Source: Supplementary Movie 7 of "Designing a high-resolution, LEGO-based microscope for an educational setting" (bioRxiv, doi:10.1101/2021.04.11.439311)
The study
The authors build a light microscope from LEGO bricks and low-cost lenses, characterise its optics, and propose simple biophysics experiments for pupils, including crystallisation, osmosis in plant cells and watching microswimmers.

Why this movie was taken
It is one of the example microswimmer experiments. The movie legend calls the organisms Paramecia (single cells covered with cilia; species not given); the matching figure legend calls them water fleas, but the main text also says paramecia. The paper describes collecting pond water, keeping it with grass for a week, and sealing drops under a cover slip; shop-bought organisms are given as an alternative. Single panel, transmitted light from an LED below the sample, high-magnification objective (a smartphone camera lens). Images in the paper were recorded with a smartphone on autofocus. No stain, fluorescent marker or treatment is described, so colours report no label. Scale bar 100 µm (about 0.6 µm per pixel). No clock is printed and the frame interval is not stated. The paper does not identify the black corner shapes or the small specks and threads.

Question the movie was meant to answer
How do these organisms move in water, and how much of that movement can be seen with this microscope?

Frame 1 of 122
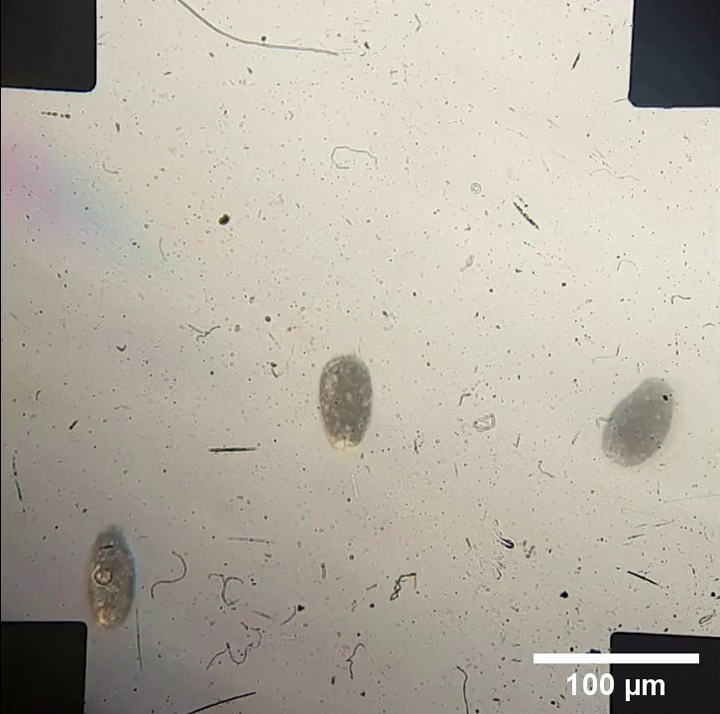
Three single-celled swimmers lie apart in a thin layer of water, each a blunt oval about 60–65 µm long by the scale bar. The smooth, limbless outline fits ciliates and rules out water fleas, which are many-celled and limbed. If the bar is right they are small for *Paramecium*, usually 100–300 µm [PMC8208649], so they may be another pond ciliate. The bar itself is uncertain: a similar one in the paper's brine shrimp movie makes larvae about 65 µm long that should be about 400 µm [PMC1687188].

In ciliates generally, thousands of cilia beat in coordinated waves, each with a stiff power stroke and a bent recovery stroke. That asymmetry matters because at this size viscosity outweighs inertia: a cell stops almost at once when its cilia stop. In free-swimming *Paramecium* the slanted beat makes the cell roll along a helical path, and calcium entry can reverse the beat so the cell backs away. The movie asks how much of this a LEGO microscope can resolve.

With no label, contrast comes from cytoplasm scattering and absorbing light. The cells look intact and granular, probably packed with food vacuoles and other inclusions. A dark ring and rod lie over the cell nearest the lower corner, but one frame cannot show whether they belong to it. The central cell's fuzzy blunt end may hint at cilia. The cells differ in sharpness, so they probably sit at different depths. One frame cannot show whether they are swimming, or which end leads.

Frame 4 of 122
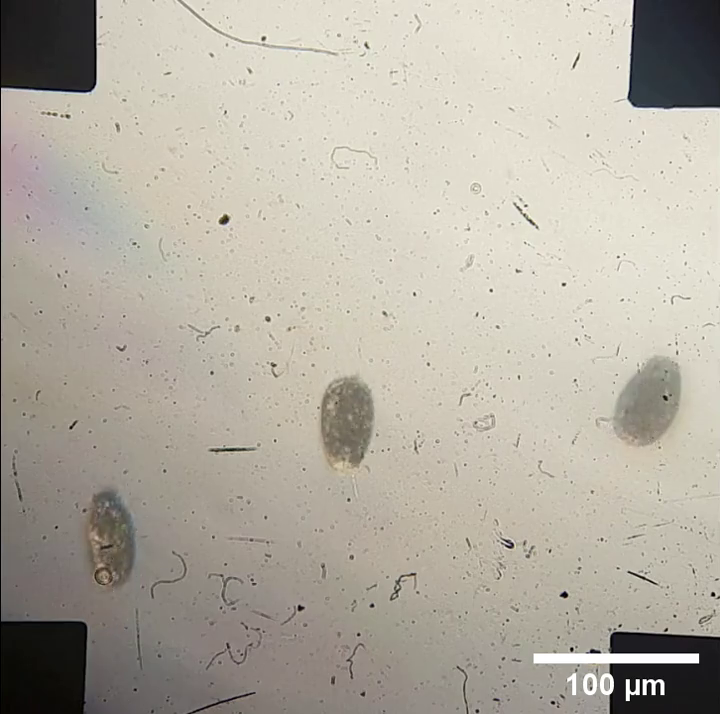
All three cells are swimming under their own power, each along its own long axis. The central cell advances about 13 µm with its narrower end in front. The right-hand cell covers about 14 µm the opposite way, and the lower-left cell goes about 24 µm, roughly parallel to it. Opposed headings while the surrounding specks stay put rule out drift or bulk flow. Steady gliding without visible bending fits propulsion by a ciliary coat, though no cilia are resolved. The different distances probably reflect different beat rates or drag near the glass. All three cells stay put over the first frame step, which suggests a repeated frame rather than a shared pause.

The granules in the central cell keep their places within its outline as it moves, so it is not visibly rolling over this short stretch.

The ring over the lower-left cell stays still as the cell slides past, so it is not a vacuole but fixed material outside the cell.

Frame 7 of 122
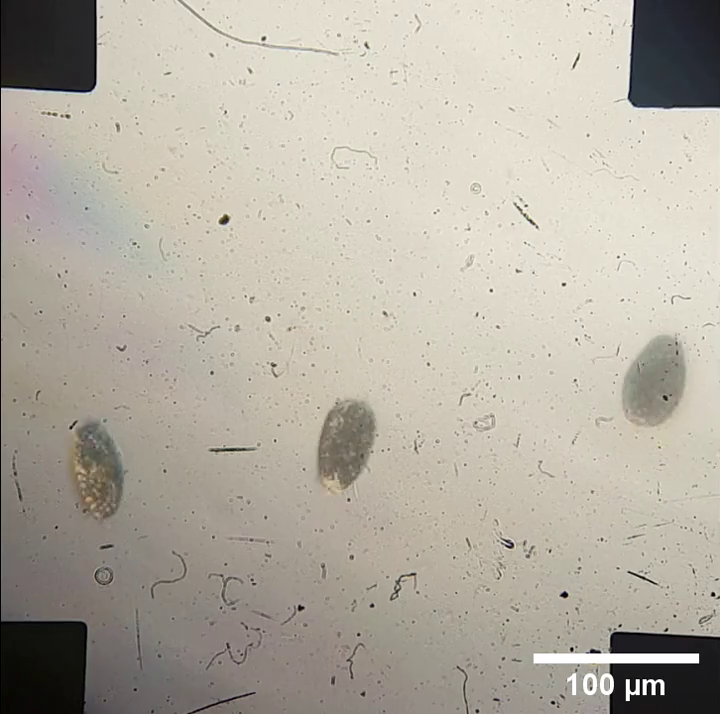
The lower-left cell now clearly outpaces the others, covering about 40 µm, roughly two-thirds of its body length, while the central and right-hand cells each gain about 13–14 µm. Because drag should stop a cell of this size almost immediately, this lead needs continued stronger propulsion or less drag, perhaps from swimming farther from the glass. All three take a short step and then a longer one together, so uneven frame timing is likelier than synchronized changes in ciliary beating.

The central cell also steers: its leading end swings by 10–15° toward the lower-left cell's side without obvious body bending. Uneven ciliary thrust between its two sides could cause this.

In the lower-left cell, pale rounded inclusions become distinct in the rear half, partly because the ring and rod no longer overlie it. The inclusions ride along without crossing the body sideways, even through a single 20 µm step. A cell rolling freely as *Paramecium* does should have turned noticeably, so this one is gliding with the same face toward us. They could be food vacuoles or storage granules. Individual cilia are still not resolved.

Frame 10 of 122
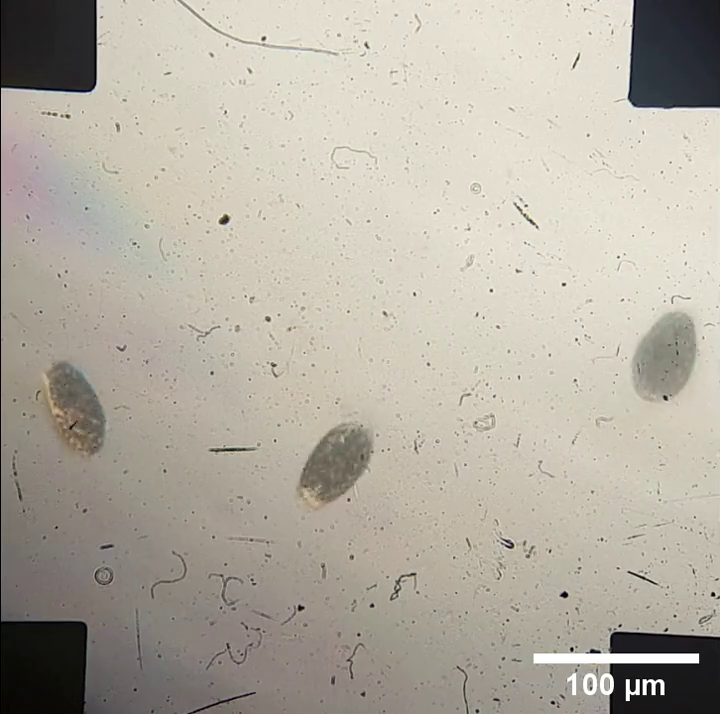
The central cell keeps turning as it swims, so its steering is sustained. Its front swings another 20° or so in the same direction as before, while it advances only about 14 µm and its body stays straight. Its granules hold their places across the body, so it turns without rolling. That favours uneven ciliary thrust between its two sides over a helix, in which the body would normally roll.

The lower-left cell also veers, by roughly 10°, while covering nearly 40 µm. From each cell's own viewpoint, the central one turns right and this one turns left, which argues against a common flow rotating them. The right-hand cell moves about 16 µm with little turning.

In the lower-left cell, pale inclusions now stand out along one flank while the other side looks smoother and darker. This is not rolling: from frame to frame the inclusions do not travel across the body. A slight change in tilt or focus, uneven lighting or cytoplasmic streaming is more likely.

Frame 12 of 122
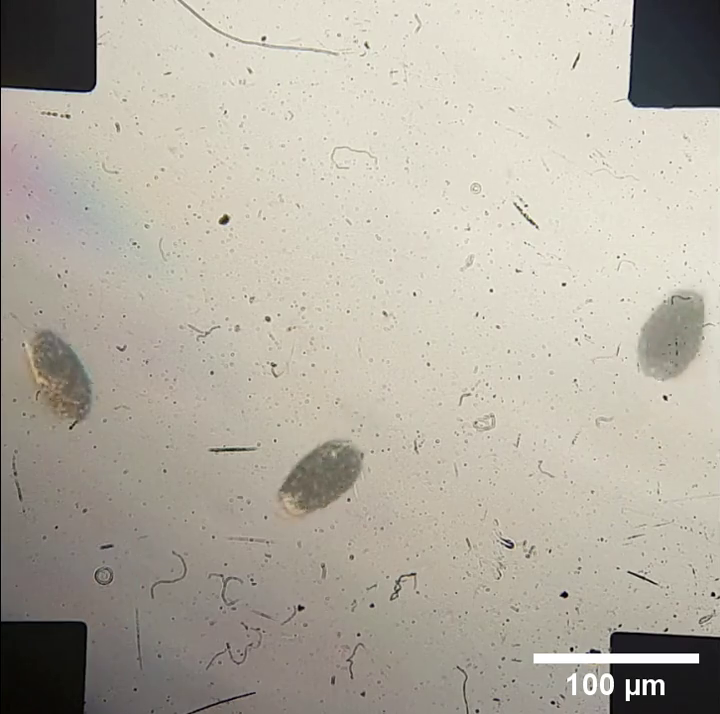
The central cell is still steering the same way, turning about another 12–15° while advancing roughly 12 µm. Its length and straight outline hold and its narrow end stays in front, so the whole body pivots rather than bends. It still does not roll, so stronger ciliary thrust on the outer side of the turn is a likelier cause than a helix.

The lower-left cell swims about 22 µm and the right-hand cell about 14 µm, both nearly straight. The lower-left cell is still the fastest, but its lead over the right-hand cell falls from about 2.5-fold to 1.6-fold. Frame timing affects all three equally, so this cell has probably slowed relative to the others, through weaker beating, more drag near the glass, or a tilt out of the focal plane.

The lower-left cell's pale inclusions stay along the same flank and rear over those 22 µm, as expected of a cell that keeps one face toward us. The cell also slides past a dark fleck without moving it, so the two probably lie at different depths.

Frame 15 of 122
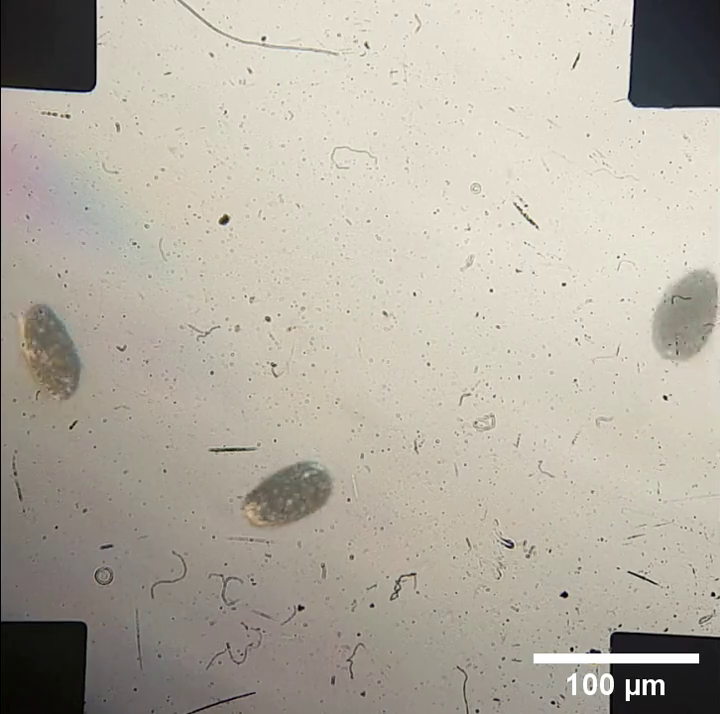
The central cell is now the fastest of the three and is still steering the same way, but along a wider curve. It advances about 22 µm while the other two each cover about 15 µm. Measured against the right-hand cell, whose pace has changed least, it has sped up and the lower-left cell has lost its lead, so neither has an inherently fixed speed. Changing ciliary thrust or drag near the glass could do this, as could a changing tilt that alters how much of the path we see.

The central cell turns another 12–15°, only about half as sharply per distance travelled as before, which fits thrust becoming more even around the body. Its turns now total about 60° without reversing.

The lower-left cell changes its steering: after veering left it now swings 5–10° to its own right as it slows.

Pale inclusions come into view across both bodies but hardly shift sideways between frames, so refocusing or a change in tilt is likelier than rolling.

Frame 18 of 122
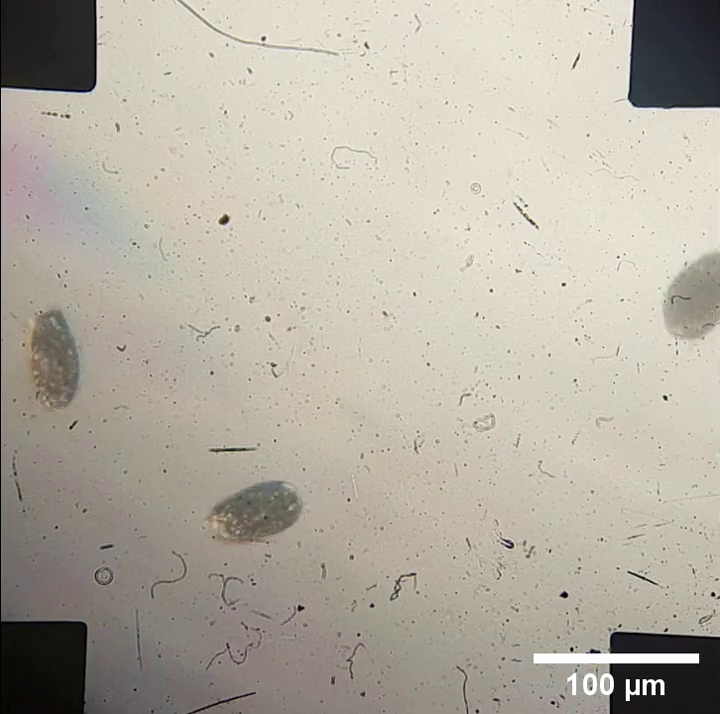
The lower-left cell stops advancing and backs up. It first creeps forward about 3 µm, nearly stalls, then retreats about 8 µm rear end first. Its length barely changes, while its front swings about 14° further to its own right, continuing the change from its earlier leftward veer. The other two keep going forward and the specks stay put, so flow cannot explain this. Most likely its cilia reversed their power stroke. In *Paramecium*, depolarization opens ciliary calcium channels, and the calcium rise reverses the beat until it is cleared. This could be the start of such an avoiding reaction, but no obstacle is visible; contact with the glass or a spontaneous depolarization is possible.

The central cell advances about 22 µm again, turning only another 5–8° the same way, so its path is still straightening. The right-hand cell swims about 12–15 µm, part of it already out of the field.

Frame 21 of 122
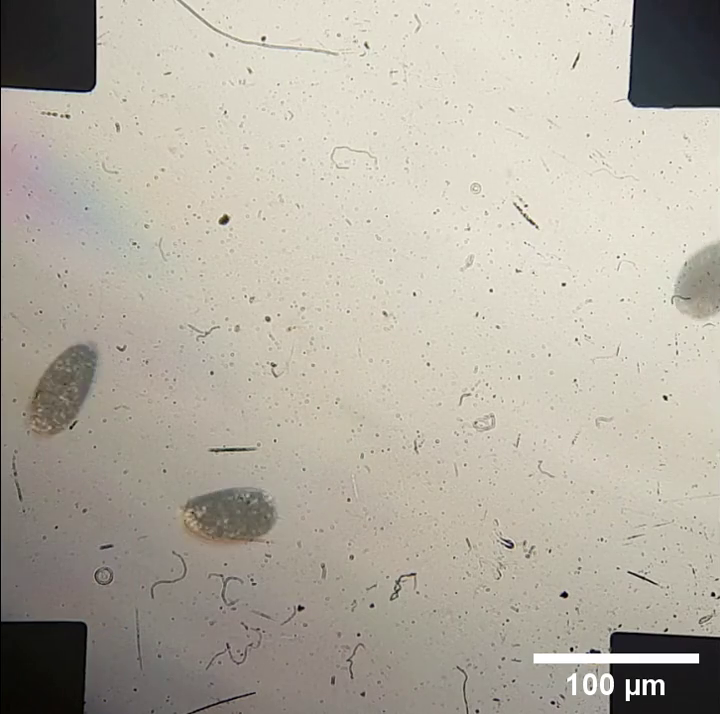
The lower-left cell continues backing up and now pivots, which strengthens the avoiding-reaction reading. Its body retreats about 19 µm while its front swings some 35° to its own right. Early on it mainly travels rear first; by the end its backward slip eases, and the front sweeps a wider arc than the rear. In *Paramecium*, falling ciliary calcium lets cilia recover forward beating unevenly around the body, producing such a pivot before a new heading [PMC9946239]. Its outline also lengthens from about 64 to 69 µm, so it probably levels out from a tilt or stretches slightly. The trigger remains unseen, and forward swimming has not resumed.

The central cell slows to about 16 µm and turns another 14° or so the same way, much more sharply for the distance than in the last interval. Its straightening was therefore temporary. Because its granules still show almost no roll, irregular steering by shifting ciliary thrust fits the alternating tight and loose stretches better than a helix.

Fine hair-like projections show at the central cell's rear and the lower-left cell's front. They are probably cilia, but their beat is not resolved.

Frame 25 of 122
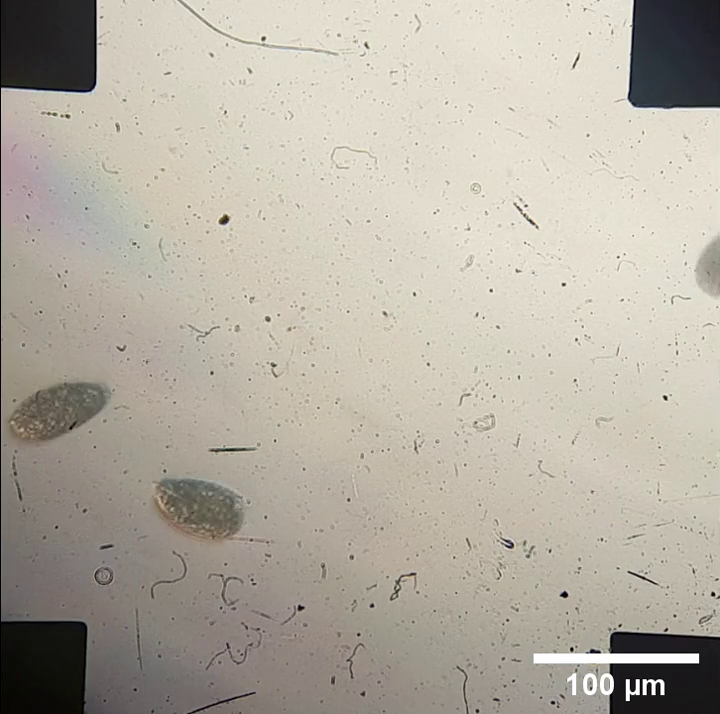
The lower-left cell is finishing its reversal and now mostly pivots. Its front sweeps about 27–30 µm while its rear shifts about half as far, turning the body another 30–35° to its own right, or roughly 80° since backing began. Its midpoint retreats about 11 µm, then nearly stops in the last step as the front keeps swinging. This fits ciliary calcium falling and forward beating returning unevenly, though forward swimming still has not resumed. The dark fleck stays put as the flank sweeps across it, so it is neither inside the cell nor a solid obstacle.

The central cell advances about 20 µm and turns another 20–25° the same way, most sharply at the end. Its heading has now swung roughly 100–110° without reversing and without visible rolling. A lasting thrust bias, perhaps from swimming beside the glass, looks likely. Its pale inclusions now stand out along its left flank, whereas the pale side was once its front. That side has kept facing the same part of the field while the body turned, so lighting, not rolling, explains the change. The right-hand cell keeps swimming out of view.

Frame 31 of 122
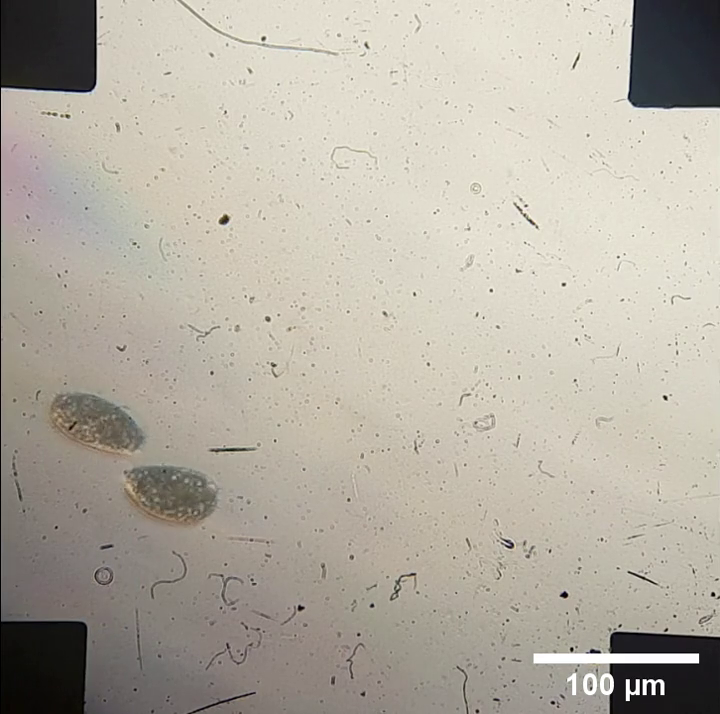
The lower-left cell has gone back to swimming forward, which completes the sequence expected of an avoiding reaction: back up, pivot, then leave on a new heading. Its front swings another 50–55° to its own right, about 130° since backing began, while its midpoint moves forward about 23 µm. Probably its ciliary calcium has fallen enough to restore forward beating, with uneven thrust still turning it.

The new course takes it almost head-on toward the central cell, and by the end only several micrometres separate their fronts. There it nearly stops while the central cell moves on, so this pause is not a repeated frame. Ciliary contact or water pushed between the cells could slow it, but no contact or renewed reversal is resolved.

The central cell advances about 19 µm and its long right turn ends, with its front swinging back perhaps 5–10° to the left as the two close. That weakens the idea of a fixed thrust bias; the neighbour's flow or ordinary variation in beating could explain it. The right-hand cell has left the field.

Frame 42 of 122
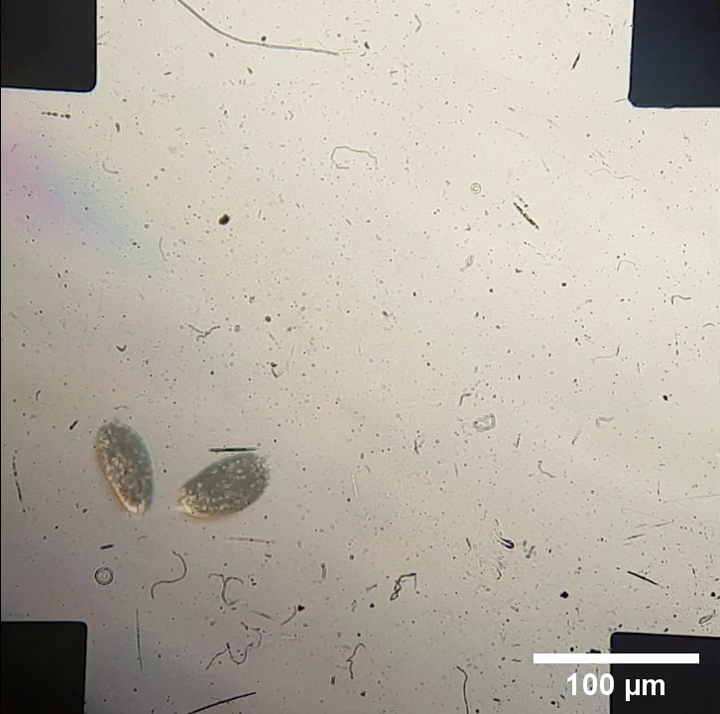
The central cell now backs away from its neighbour, probably its own avoiding reaction. It first creeps forward about 4 µm past the other cell's front, stalls with about 12 µm between the bodies, then retreats nearly 40 µm rear first while its front swings about 40° to its left. Its rightward turning has now reversed, further weakening a fixed thrust bias.

In *Paramecium*, touching the front opens mechanosensitive channels that depolarize the cell and reverse its cilia. Ciliary contact here could do the same, though none is resolved and spontaneous depolarization remains possible. Simple pushing is unlikely: the neighbour follows with only about 7–14 µm between the bodies, yet the central cell moves away as fast as the neighbour advances, or faster. A push through water should move it more slowly than the pusher.

The lower-left cell is the first to give way. It slips back about 5 µm while the central cell is still advancing, then swims forward and turns another 45–50° right, gaining over 30 µm and clearing the stationary fleck. The backslip could be a weak reversal or water pushed by its neighbour. A pale wisp projects from the central cell's front, possibly a ciliary tuft, and short hairs stand out along its rear, but no beat is resolved.

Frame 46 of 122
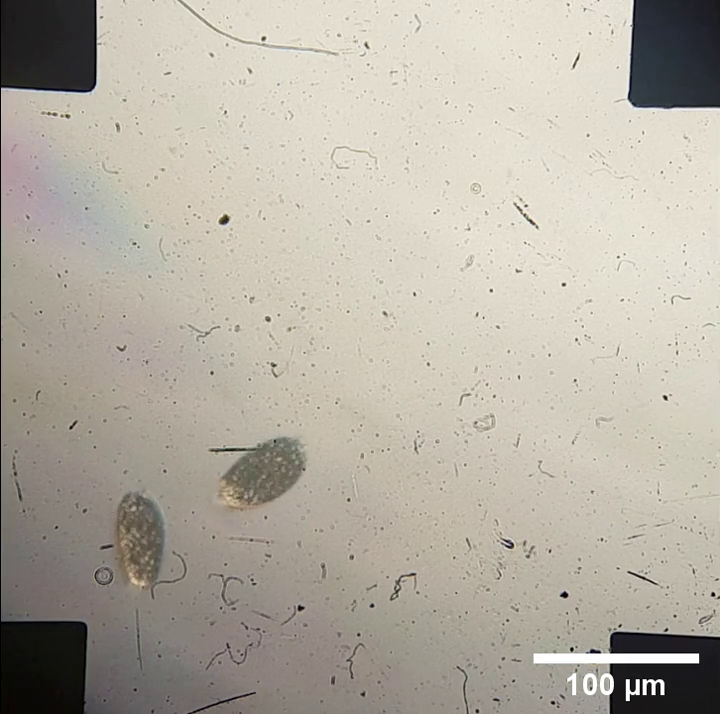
The central cell is still backing away, although its neighbour is now well out of reach. It retreats about 25 µm rear first while the gap between the two fronts widens from roughly 20 to 70 µm, so no continuing push from the neighbour is needed. The retreat is uneven: it almost stalls, at about a third of the neighbour's pace, then speeds up to about two-thirds or more. Since both cells share the frame timing, this is a real change, perhaps a second depolarization renewing calcium entry before the first reversal had cleared. Its front swings only 5–8° further left, so the strong pivot seen in the other cell has not appeared. Short hairs fringe its rear, probably cilia, but their beat is unresolved.

The lower-left cell swims forward about 45 µm, its right turn easing to 15–20°, so its thrust is probably evening out. The pale band that marked one flank spreads over more of the visible face. Its inclusions ride forward without crossing the body, so this is not rolling; the pale side keeps facing the same part of the field as the body turns, as lighting would make it.

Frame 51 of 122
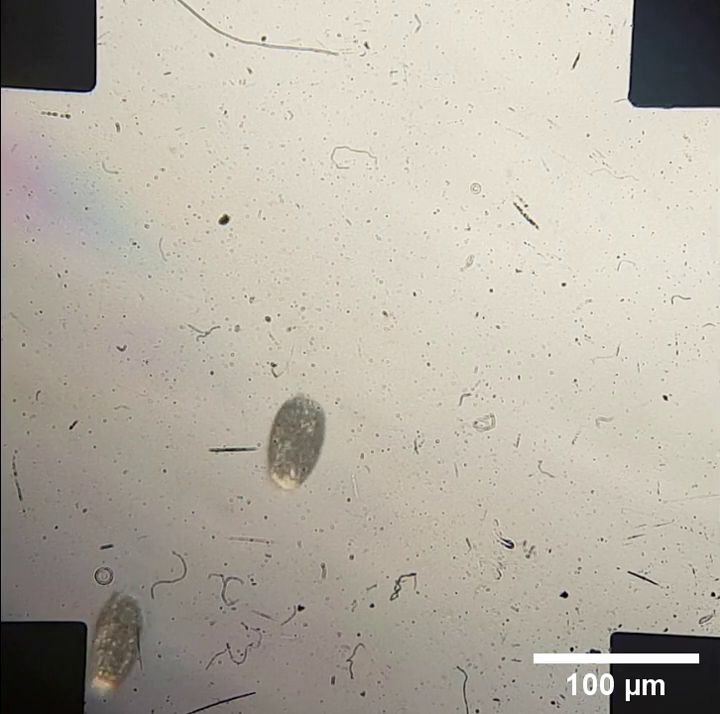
The central cell is still backing up and has now begun the strong pivot that was missing before. Its midpoint retreats another 28 µm or so while its narrow front swings about 40° to its left, most clearly in two of the longer steps, for roughly 85–90° since backing began. The front sweeps about 35 µm, against 28 µm for the rear. In the other cell backing faded as the pivot grew; here both continue together, and forward swimming has not returned. Probably ciliary calcium is still high enough to keep much of the coat reversed, while uneven beating around the body turns it.

The lower-left cell swims forward about 63 µm toward the edge of the field. It turns another 15–20° right, mostly early, then runs nearly straight, as expected if its thrust has evened out. Its visible inclusions shift by at most a small roll over this whole body length of travel, so it still keeps nearly the same face toward us. A fringe of probable cilia shows at its rear without a resolvable beat. Both cells' short and long steps coincide, so those pauses reflect frame timing.

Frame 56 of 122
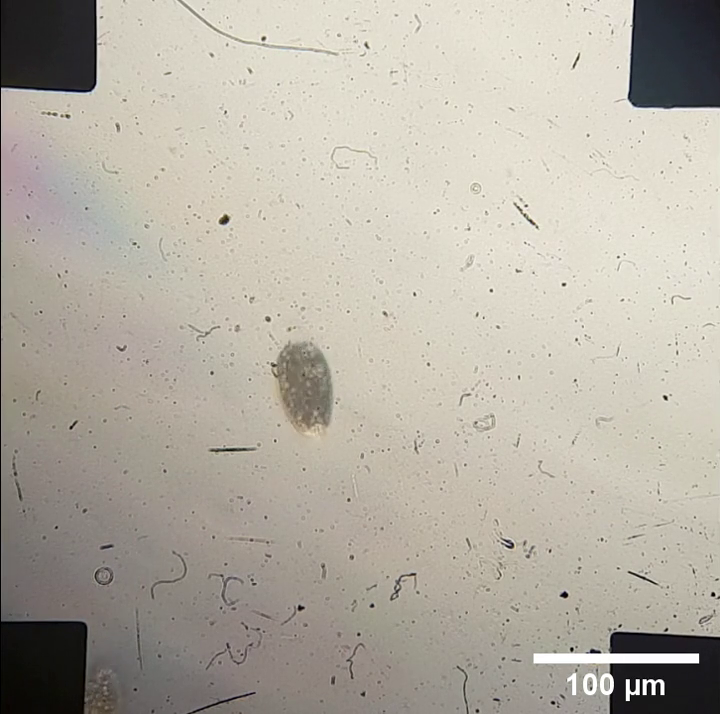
The central cell's backing has become straighter, so the strong pivot was not the end of its reversal. It retreats another 33 µm or so, rear first, while its front swings 25–30° further left, about half as sharply per distance as before. Its pace also rises from under half to about 70% of its neighbour's, although the neighbour may itself have slowed. This would fit calcium staying high, or rising again, so that cilia around the body reverse more evenly. Total retreat is now roughly 120 µm, two body lengths, against less than 40 µm for the neighbour's reversal. In *Paramecium*, backing lengthens after repeated stimulation [PMC4052044]; one brief touch seems a weaker explanation here, though the cause is unseen.

Its pale granules rearrange and the bright tip narrows to one side, but the granules hardly move across the body from frame to frame. Refocusing, lighting or streaming cytoplasm explains this better than rolling.

The lower-left cell keeps swimming forward, its rear advancing about 50 µm, and has almost left the field.

